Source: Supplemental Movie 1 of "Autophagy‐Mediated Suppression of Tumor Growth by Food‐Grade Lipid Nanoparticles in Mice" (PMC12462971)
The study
The authors make food-grade lipid nanoparticles (FLNs) from soybean oil and monoglyceride, give them to cultured cells, mainly human colon cancer cells, and examine how the particles are taken up, where they go inside the cell and what they do to it.

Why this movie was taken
It is part of tracking FLNs inside cells. Confocal imaging in one two-colour panel: FLNs are red, lipid droplets (LDs) are green; overlap of the two appears yellow to orange. The cells are probably Caco-2, but the caption does not name the line. The dyes, the FLN dose and the moment of FLN addition are not given for this movie; elsewhere the paper labels FLNs with Nile red. A date and clock are printed in each frame, from 14:34:08 to 18:03:59, so about 3.5 h over 76 frames (about 2.8 min apart on average). Scale bar 25 µm. A companion movie shows FLNs with lysosomes instead.

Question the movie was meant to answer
Where are the FLNs relative to the lipid droplets over time, and does any overlap between the two change?

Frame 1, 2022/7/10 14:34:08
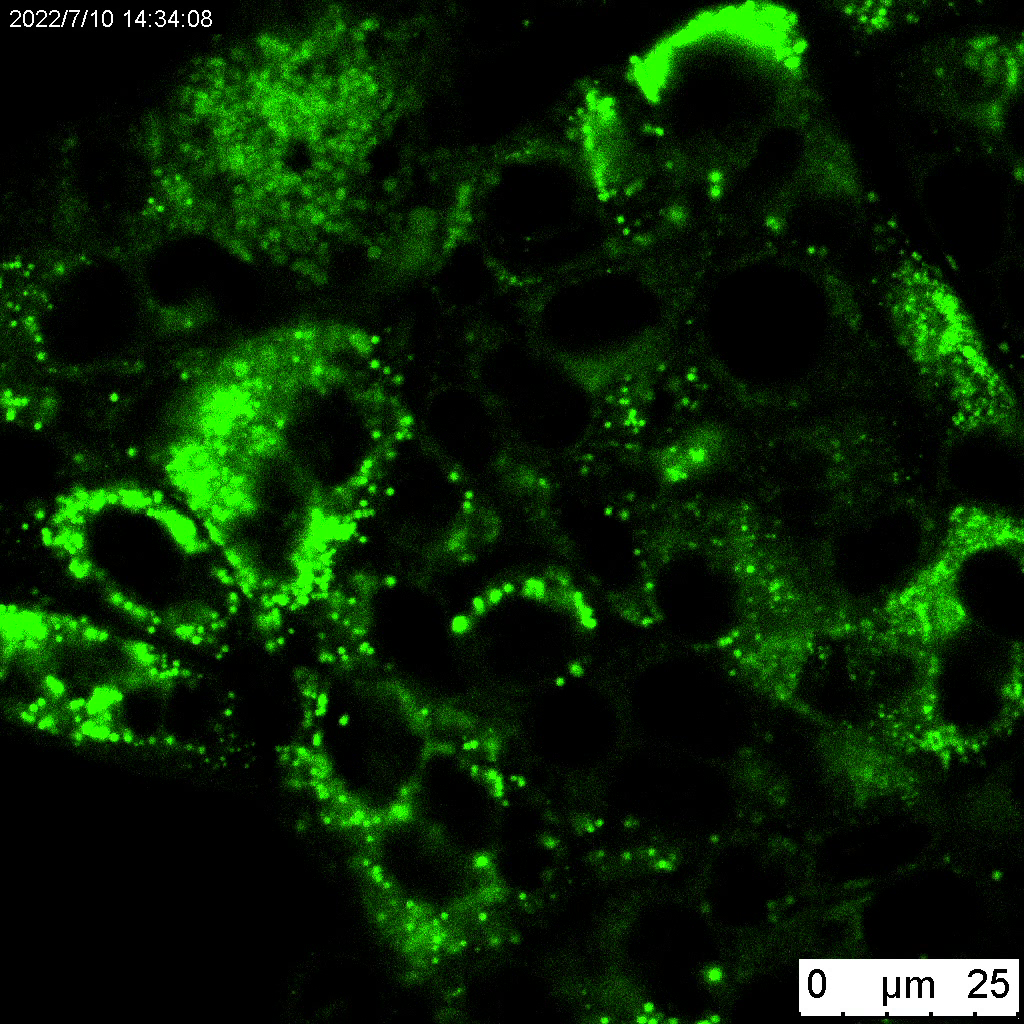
These colon cancer cells (probably Caco-2) store fat in lipid droplets: triglyceride and sterol ester cores under a phospholipid monolayer, budded from the endoplasmic reticulum. Droplets grow when fatty acids are esterified and shrink when lipases or lipophagy release them. FLNs bring in the same class of lipid, soybean triglyceride with monoglyceride. An FLN might be endocytosed and broken down, its fatty acids then re-esterified into droplets, or its label might reach droplets by transfer. The experiment asks whether FLN signal meets these stores, and overlap alone will not separate delivery of intact particles from movement of lipid or dye.

At the start the cells already hold droplets but show no detectable FLN signal, so the particles are probably not yet added or too few inside to see. The droplet marker picks out beads of about a micrometre or less that ring the unstained nuclei or pack into dense perinuclear clusters, where saturation hides individual droplets. Stores differ greatly between neighbours: some cells are packed, others have a few scattered beads, as is known for droplet content in other cultured lines. The fainter cytoplasmic haze is probably dye in ER and other membranes, or out-of-focus droplets. This is the baseline for judging later overlap.

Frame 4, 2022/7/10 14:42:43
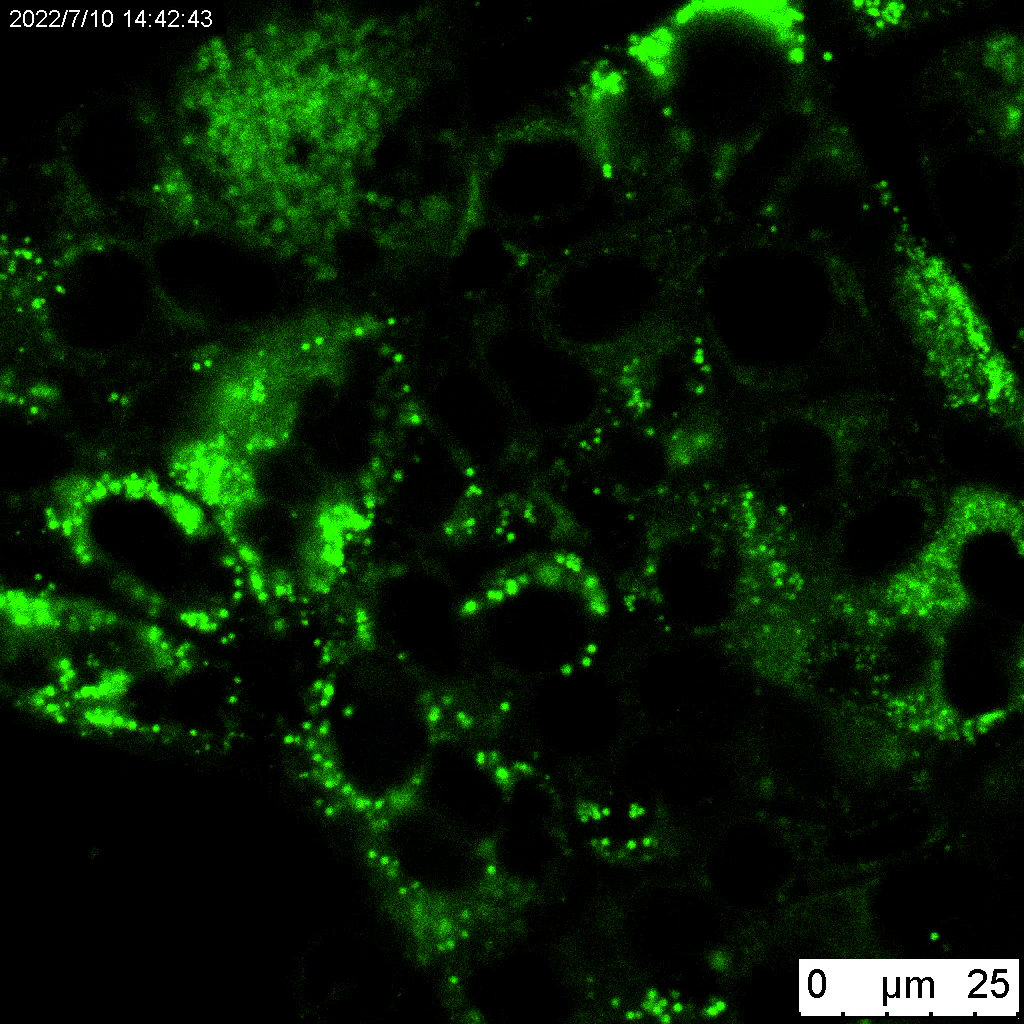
The cells keep their droplet stores in the same places and still show no FLN signal, so this remains baseline traffic with no overlap to score. Droplets held around nuclei barely travel: the ring hugging the oval nucleus and the arc capping another persist, while individual beads are reshuffled within them. Such jostling over minutes is typical of droplets, which in other cells mostly diffuse in crowded cytoplasm, with occasional motor-driven runs along microtubules; frames nearly three minutes apart would miss those runs.

The densest store, in the large cell beside that oval nucleus, steadily loses brightness, its upper part fading to haze while separate beads become visible lower down. Lipolysis usually takes hours to shrink stores this much, so bleaching or a small focal shift is the likelier reason, especially as much of the marker signal dims elsewhere too. Droplets moving out of the plane could add to the loss. Falling marker signal therefore cannot yet be read as fat being consumed.

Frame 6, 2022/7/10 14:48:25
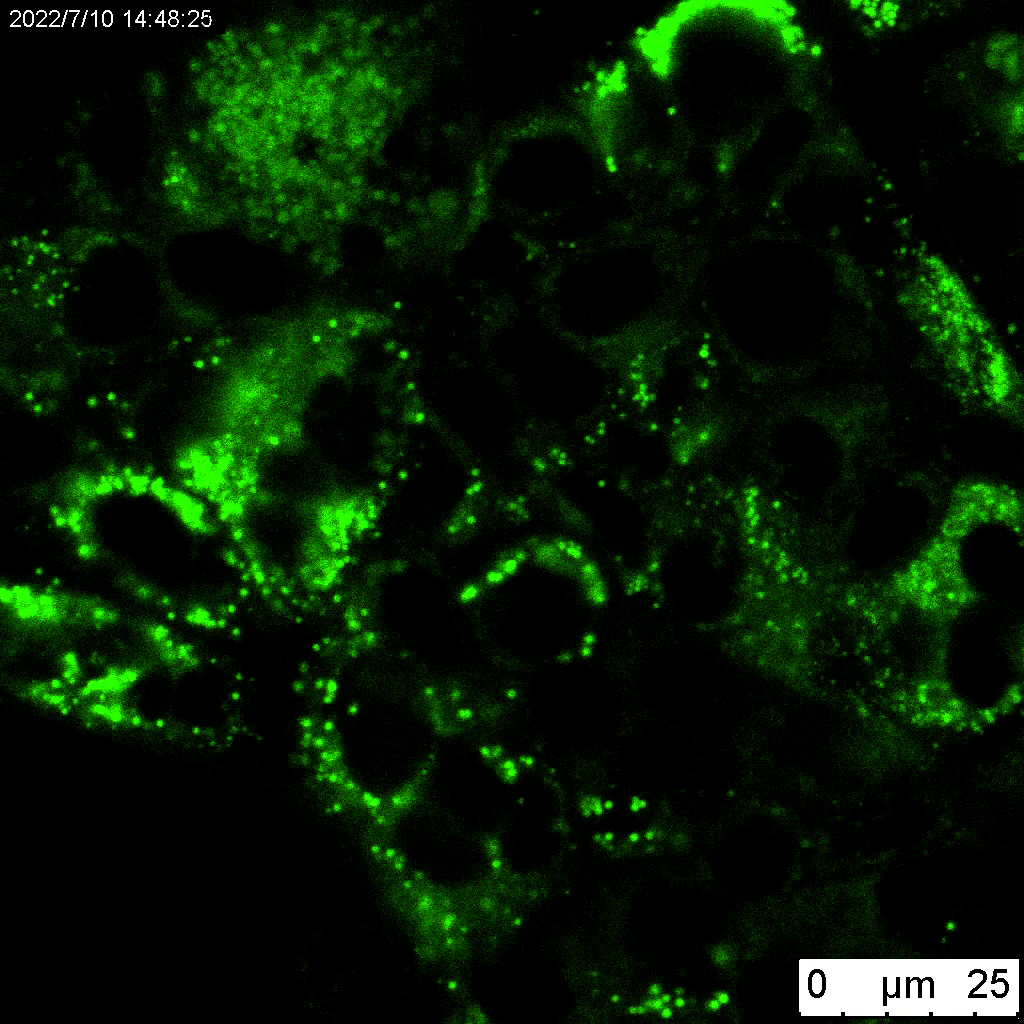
The cells still show no detectable FLN signal, so about 14 minutes in, the droplet population is still at its own baseline and there is no overlap to score. Within it, tethered and mobile droplets are separating. The arc capping one nucleus and the ring around the oval nucleus hold their outlines, probably because droplets there are crowded against ER and cytoskeleton. In the neighbouring large cell, the compact store loosens into a broader patch edged by separate beads, and small beads scatter through the cytoplasm below it. Local spreading or droplets entering the focal plane would both look like this; new droplet formation is not needed to explain it.

One bead stays inside the dark outline of a lower nucleus throughout. It probably sits in a nuclear fold or just above or below the nucleus, though nuclear droplets are known in other cells and one plane cannot exclude that.

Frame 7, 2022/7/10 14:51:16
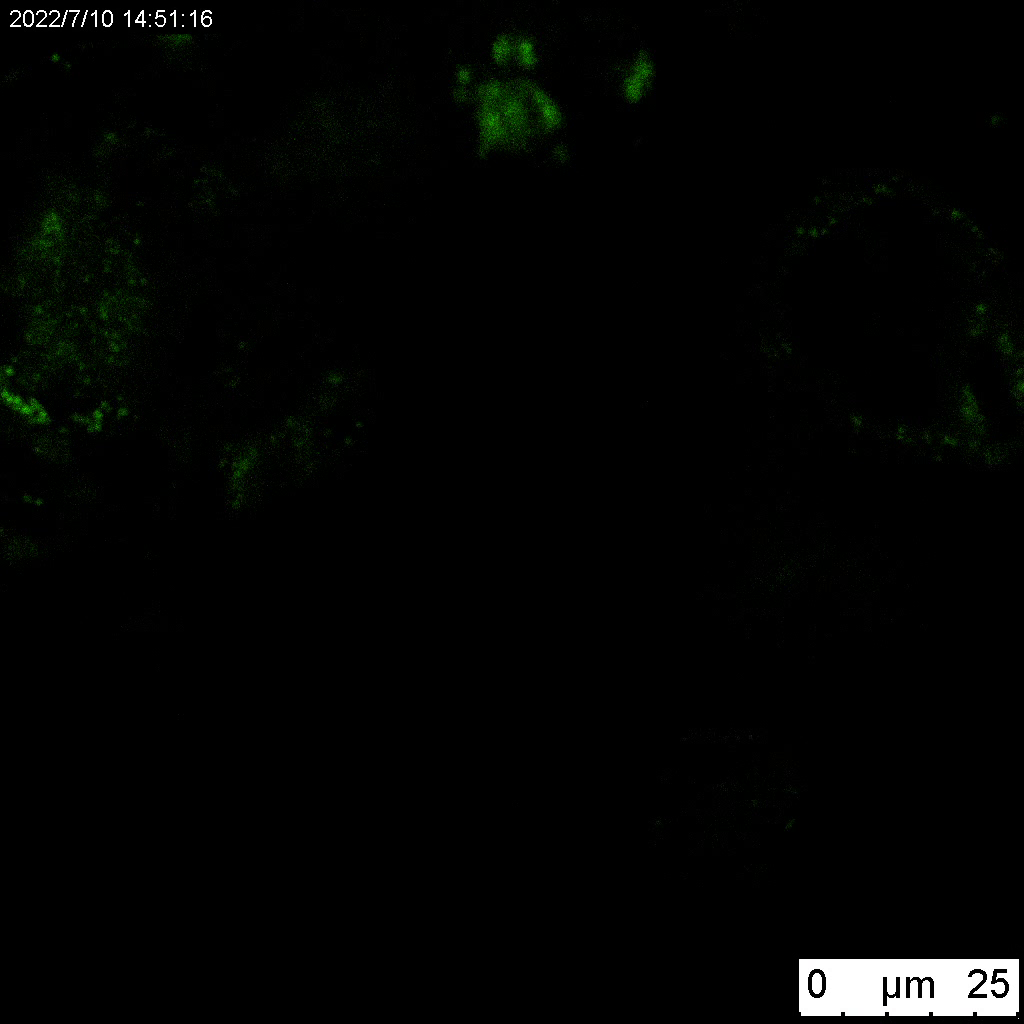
These are probably different cells, or another depth of the culture, so this interval says nothing about how the earlier droplets behaved. The capped nucleus, the oval nucleus with its ring and the dense stores beside it are all gone at once. Lipolysis or lipophagy could not empty so many cells within three minutes, and it would not replace them with differently arranged droplets. A stage or focus shift fits better, perhaps while FLNs were being added, though nothing here shows that addition.

The cells now in view, though much dimmer, still hold droplets: one is filled with beads, and others line a dark area about 25 µm across, wider than the earlier nuclei and so perhaps more than one nucleus or a cell's interior. No FLN signal is detectable, even in the brightest clump. The earlier baseline cannot be carried over cell by cell.

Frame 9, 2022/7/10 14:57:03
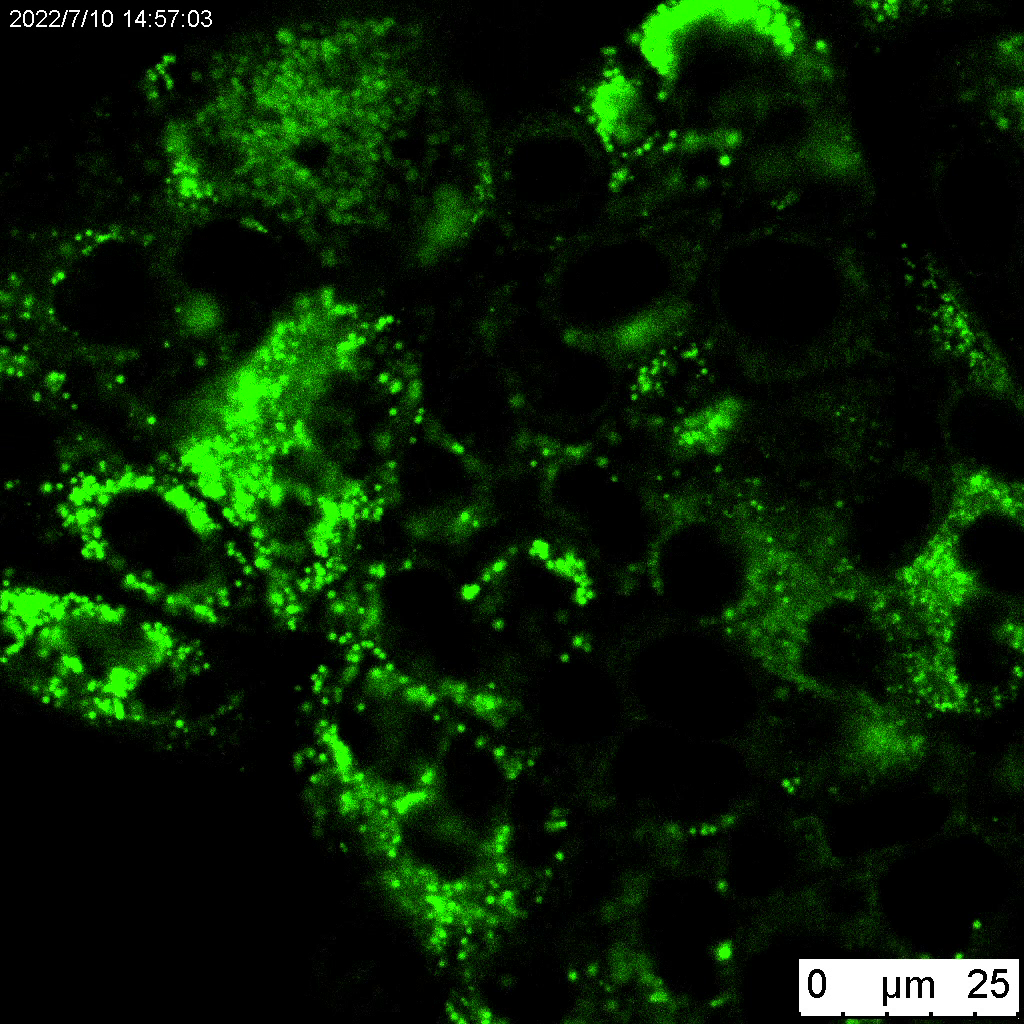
The original cells are back with their droplet stores largely intact, so the interruption was an imaging shift and the cells had not consumed or rebuilt their fat. The landmarks from before return together: the ring of droplets around the oval nucleus, the dense store in the large neighbouring cell and an arc capping another nucleus. The dim cells persisted at 14:54 with only small bead shifts, and the bright stores reappeared within the next three minutes, far too fast for droplet synthesis across a whole cell sheet. The earlier caution needs correcting: the baseline can be carried over for these recognisable cells, though not bead by bead.

That droplets hold this arrangement over about nine minutes supports perinuclear crowding or tethering. Neighbours still differ widely, from packed cells to nearly empty ones. No FLN signal is detectable even beside the densest stores, so overlap still cannot be scored.

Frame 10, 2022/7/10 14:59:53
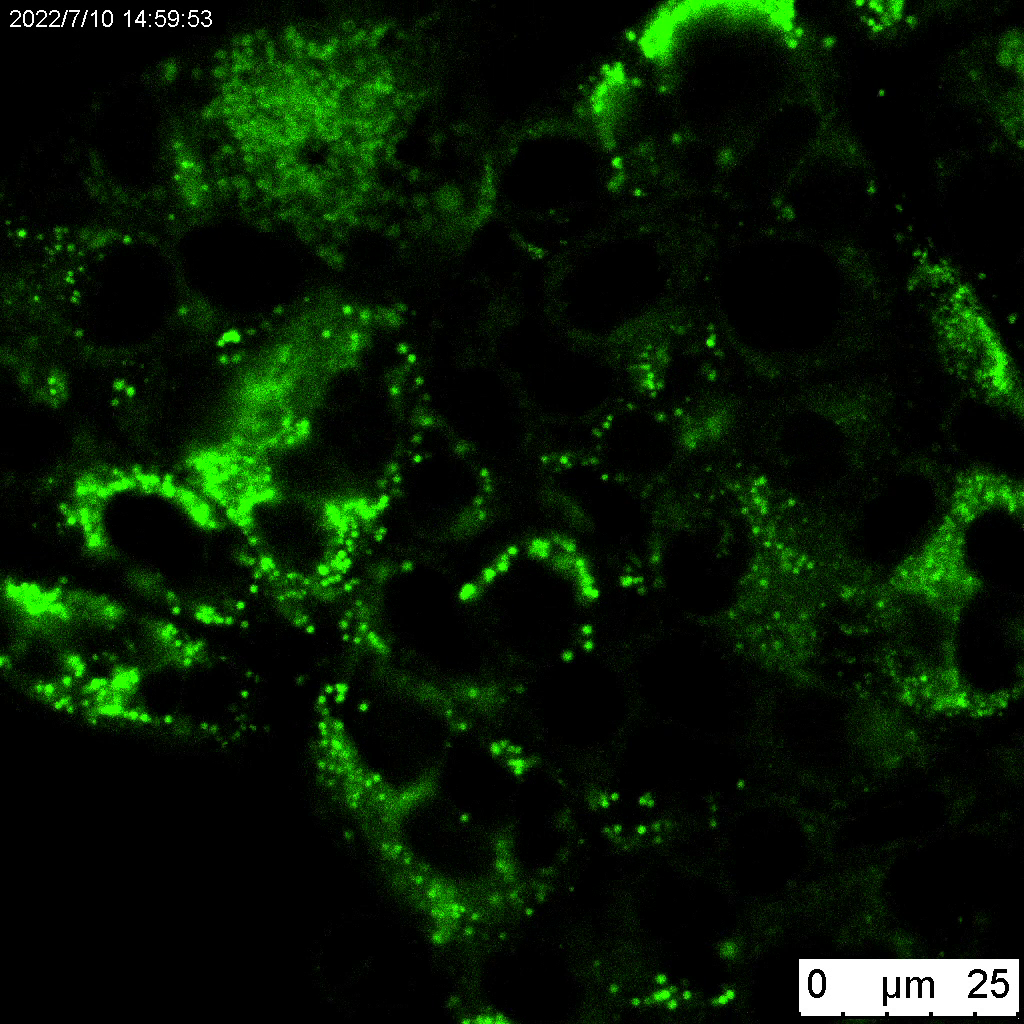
The large cell's droplets now line a rounded dark area, probably its nucleus. Three minutes earlier this area was only faintly outlined and partly covered by beads. The upper part of the store fades to haze at the same moment, while separate beads line the cell's far side and small clusters come up in other cells. Losses and gains together across many cells suggest that the optical section has moved to a slightly different depth, rather than that fat was burned or made. The dense store was bright at 14:57 and is dimming again, so bleaching alone is now a weaker explanation for its earlier fading.

If so, this depth shows droplets packed against the nucleus as a partial shell, probably because it excludes them and the surrounding ER and cytoskeleton crowd them. The oval nucleus keeps most of its ring and the capped nucleus its arc, which supports slow turnover of these positions. FLN signal remains undetectable, so overlap still cannot be scored.

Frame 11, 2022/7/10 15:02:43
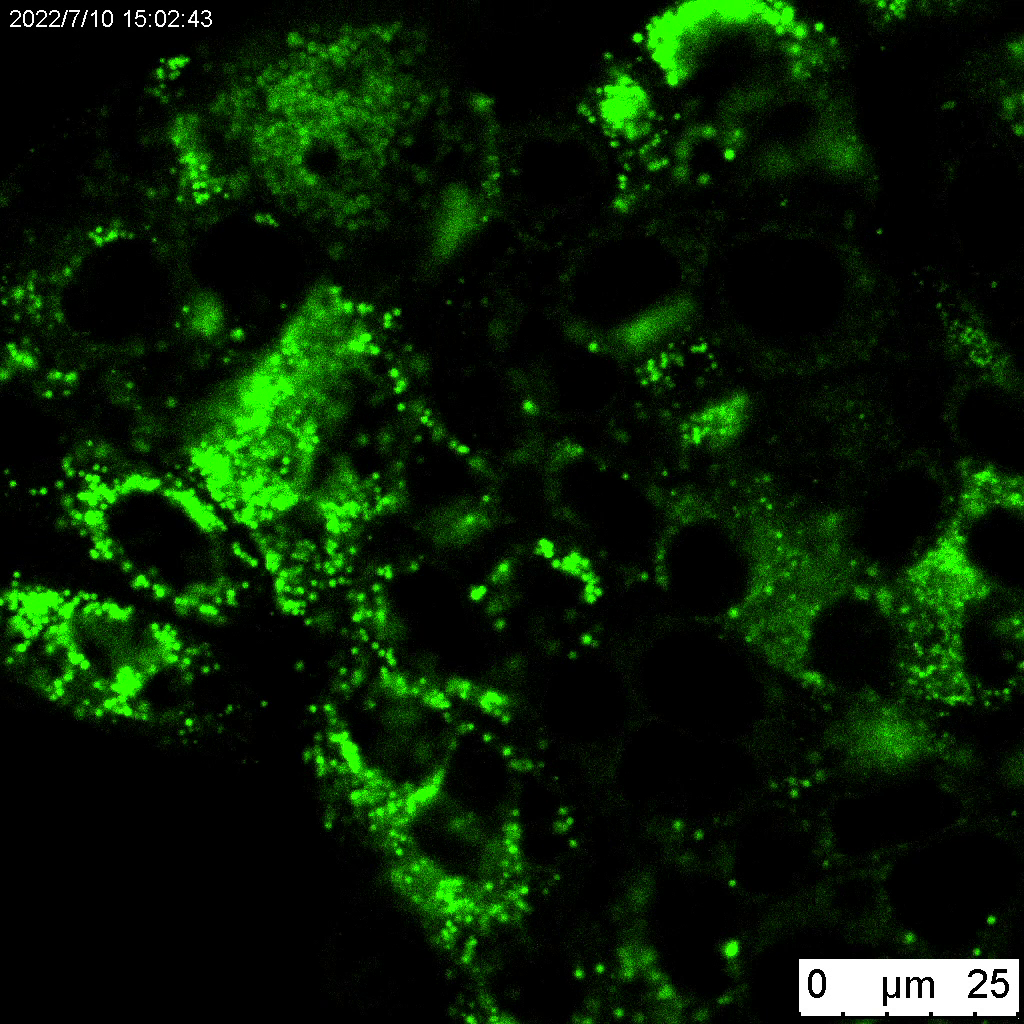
The large cell's droplets again fill its store from end to end, and beads and haze now cover the rounded dark area that they lined three minutes ago. A nucleus cannot vanish that fast, so the section has probably moved above or below it, and the shell of droplets seems to continue over the nuclear surface. Dark, nucleus-like outlines sharpen in the sparse cells at the same time, as a change of depth would produce. The recovered brightness further weakens bleaching or lipolysis as the cause of the earlier fading.

The oval nucleus now has beads along its lower side as well, so its droplets surround it more fully than one plane showed. The other nucleus keeps only part of its arc. Droplets there may have dispersed or left the plane, so its persistence is weaker evidence of tethering than I suggested. Smooth patches beside several nuclei are probably out-of-focus droplets or dye-rich membranes. FLN signal remains undetectable, so overlap still cannot be scored.

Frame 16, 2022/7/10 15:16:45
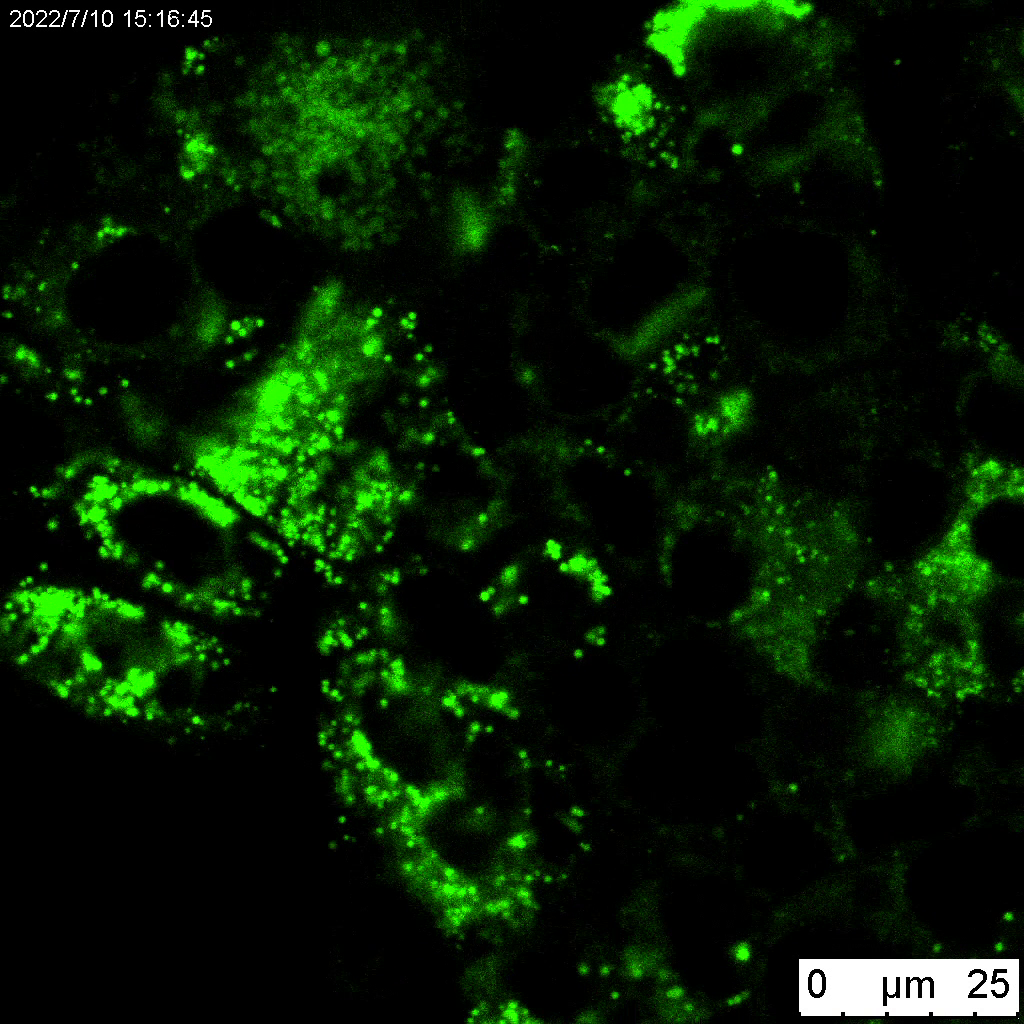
The cells keep their droplet stores through another 14 minutes without detectable FLN signal, so at about 43 minutes this is still baseline. In the large cell, the dark nucleus-like area opens again at 15:05 and is covered by 15:08, which fits another brief change of depth. Droplets capping the smaller nucleus form a fuller arc at 15:05 and a broken one afterward. That corrects my last note: the broken arc is probably a matter of depth, so it does not count against tethering.

From 15:08 the view is steadier, and the dense store resolves into more separate beads, especially toward its lower end. Droplets may be loosening there, or focus may be sharper. The beads at that end also withdraw a few micrometres, widening the unstained gap to the cells below. The cell margin may be retracting, or droplets may be moving inward, but without a membrane marker neither can be confirmed.

